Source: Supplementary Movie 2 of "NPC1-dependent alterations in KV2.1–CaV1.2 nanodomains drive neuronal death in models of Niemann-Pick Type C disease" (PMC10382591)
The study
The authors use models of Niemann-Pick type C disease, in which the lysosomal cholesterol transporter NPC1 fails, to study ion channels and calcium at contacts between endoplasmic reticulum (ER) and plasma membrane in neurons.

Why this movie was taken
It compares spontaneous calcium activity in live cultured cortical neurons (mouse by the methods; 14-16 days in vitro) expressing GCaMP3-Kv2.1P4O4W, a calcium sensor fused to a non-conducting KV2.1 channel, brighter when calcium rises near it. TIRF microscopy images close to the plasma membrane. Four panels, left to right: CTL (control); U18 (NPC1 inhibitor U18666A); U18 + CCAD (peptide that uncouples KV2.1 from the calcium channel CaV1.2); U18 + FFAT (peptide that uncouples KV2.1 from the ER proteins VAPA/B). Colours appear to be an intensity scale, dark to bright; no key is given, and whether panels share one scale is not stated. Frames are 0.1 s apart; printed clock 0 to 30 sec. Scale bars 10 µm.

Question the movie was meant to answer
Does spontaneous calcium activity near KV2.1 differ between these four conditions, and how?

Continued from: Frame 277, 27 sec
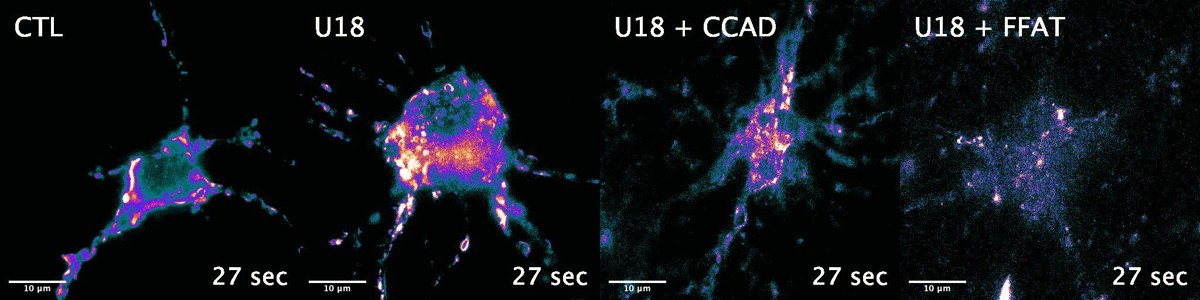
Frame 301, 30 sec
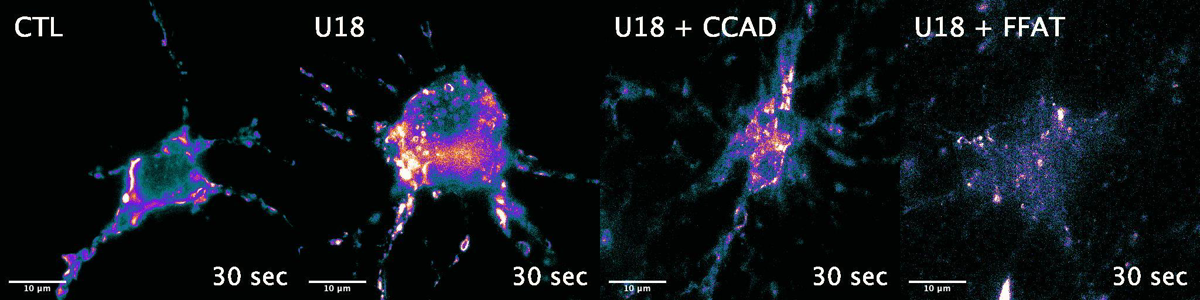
All four neurons are quiet to the end. The U18 neuron's flank, mid-soma band and dendrites hold steady, leaving about 12 seconds without a transient.

Over 30 seconds the U18 neuron produced six calcium events, four small and two large, and the control neuron two small ones. All reached soma and dendrites together. The CCAD and FFAT neurons produced none, apart from a slow brightening of the CCAD soma and a steady fade of the FFAT field. NPC1 block in this cell thus goes with more frequent and much larger transients, while baseline activity already exists in the control. The silence of the other two fits a model in which the activity needs both links: CCAD would separate CaV1.2 from the clusters, and FFAT would loosen the ER contacts that organise them. The movie does not show whether the calcium came through CaV1.2 or from the ER, nor whether these events are action potentials in a more excitable cell.

With one neuron per condition, irregular events and unequal sensor brightness, chance differences in network input could also explain the contrast. Many more cells are needed to establish a treatment effect.

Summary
Kv2.1 clusters hold ER against the neuron's plasma membrane and, from other work, recruit CaV1.2, so GCaMP3 fused to Kv2.1 reports calcium close to that entry site. The U18 neuron was the most active. It fired small transients near 0.9, 7.2, 17.3 and 18.1 sec and large ones starting at 3.5 and 9.4 sec, which peaked about 0.3 sec later and recovered over roughly two seconds. The control neuron fired two small transients, at 2.5-2.8 and 24.1 sec, each gone within about half a second of its peak. In both cells every event began in soma and dendrites within the same 0.1 sec frame or two, so brief depolarizations opening voltage-gated calcium channels, perhaps amplified by ER release, probably drove them. The CCAD and FFAT neurons had no transient. The CCAD soma brightened slowly between about 9 and 24 sec. The FFAT cell faded to a little over half its starting display level, and debris beside it faded too, so bleaching or focus drift is likelier than falling calcium.

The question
Yes, activity differs between these four neurons, but the movie answers the question only partly. The U18 neuron had six events against the control's two, and its two large ones far exceeded anything in the control. Its small events resembled the control's in spread and speed, so NPC1 block may increase activity that already exists. A transient like the control's, or like the small U18 ones, would have shown in the CCAD and FFAT neurons, so their silence is real for cell-wide events. Sparks confined to single clusters could be missed there. This fits a need for both the CaV1.2 and VAP links. One neuron per condition cannot establish it, because network input, sensor level or cell health could differ. Clipping hides U18 peak sizes, and the calcium source is untested.

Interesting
1. All events look like cell-wide spikes, not sparks at single clusters. In hippocampal neurons the same kind of sensor reports both: global spikes that accompany action potentials, and local sparks that do not (PMC6839919). The U18 flank that stands out each time does not rise first, so dense sensor or more CaV1.2 there is likelier than a trigger zone. Fairly sure of the simultaneity, less of the cause. NPC1 block could therefore act by raising excitability as well as CaV1.2 clustering. Test: record voltage during imaging, then add nimodipine, tetrodotoxin or thapsigargin separately.

2. In both large events calcium began to fall in the dendrites a tenth of a second or so before the mid-soma peaked and levelled off. Thin processes may extrude calcium faster, while the soma receives inward spread or ER release. Fairly sure of the order, less of the mechanism. Test: use a faster, unclipped cytosolic sensor, and block SERCA or Na⁺/Ca²⁺ exchange.

3. The U18 neuron has sensor-bearing rings in a dim soma region, and they brightened and dimmed with nearby membrane. They could be membrane folds or enlarged endolysosomes carrying sensor. Low confidence, because surrounding haze could mimic their response. Test: add LAMP1 and a membrane-impermeant dye, and compare ring counts across many control and U18 neurons.

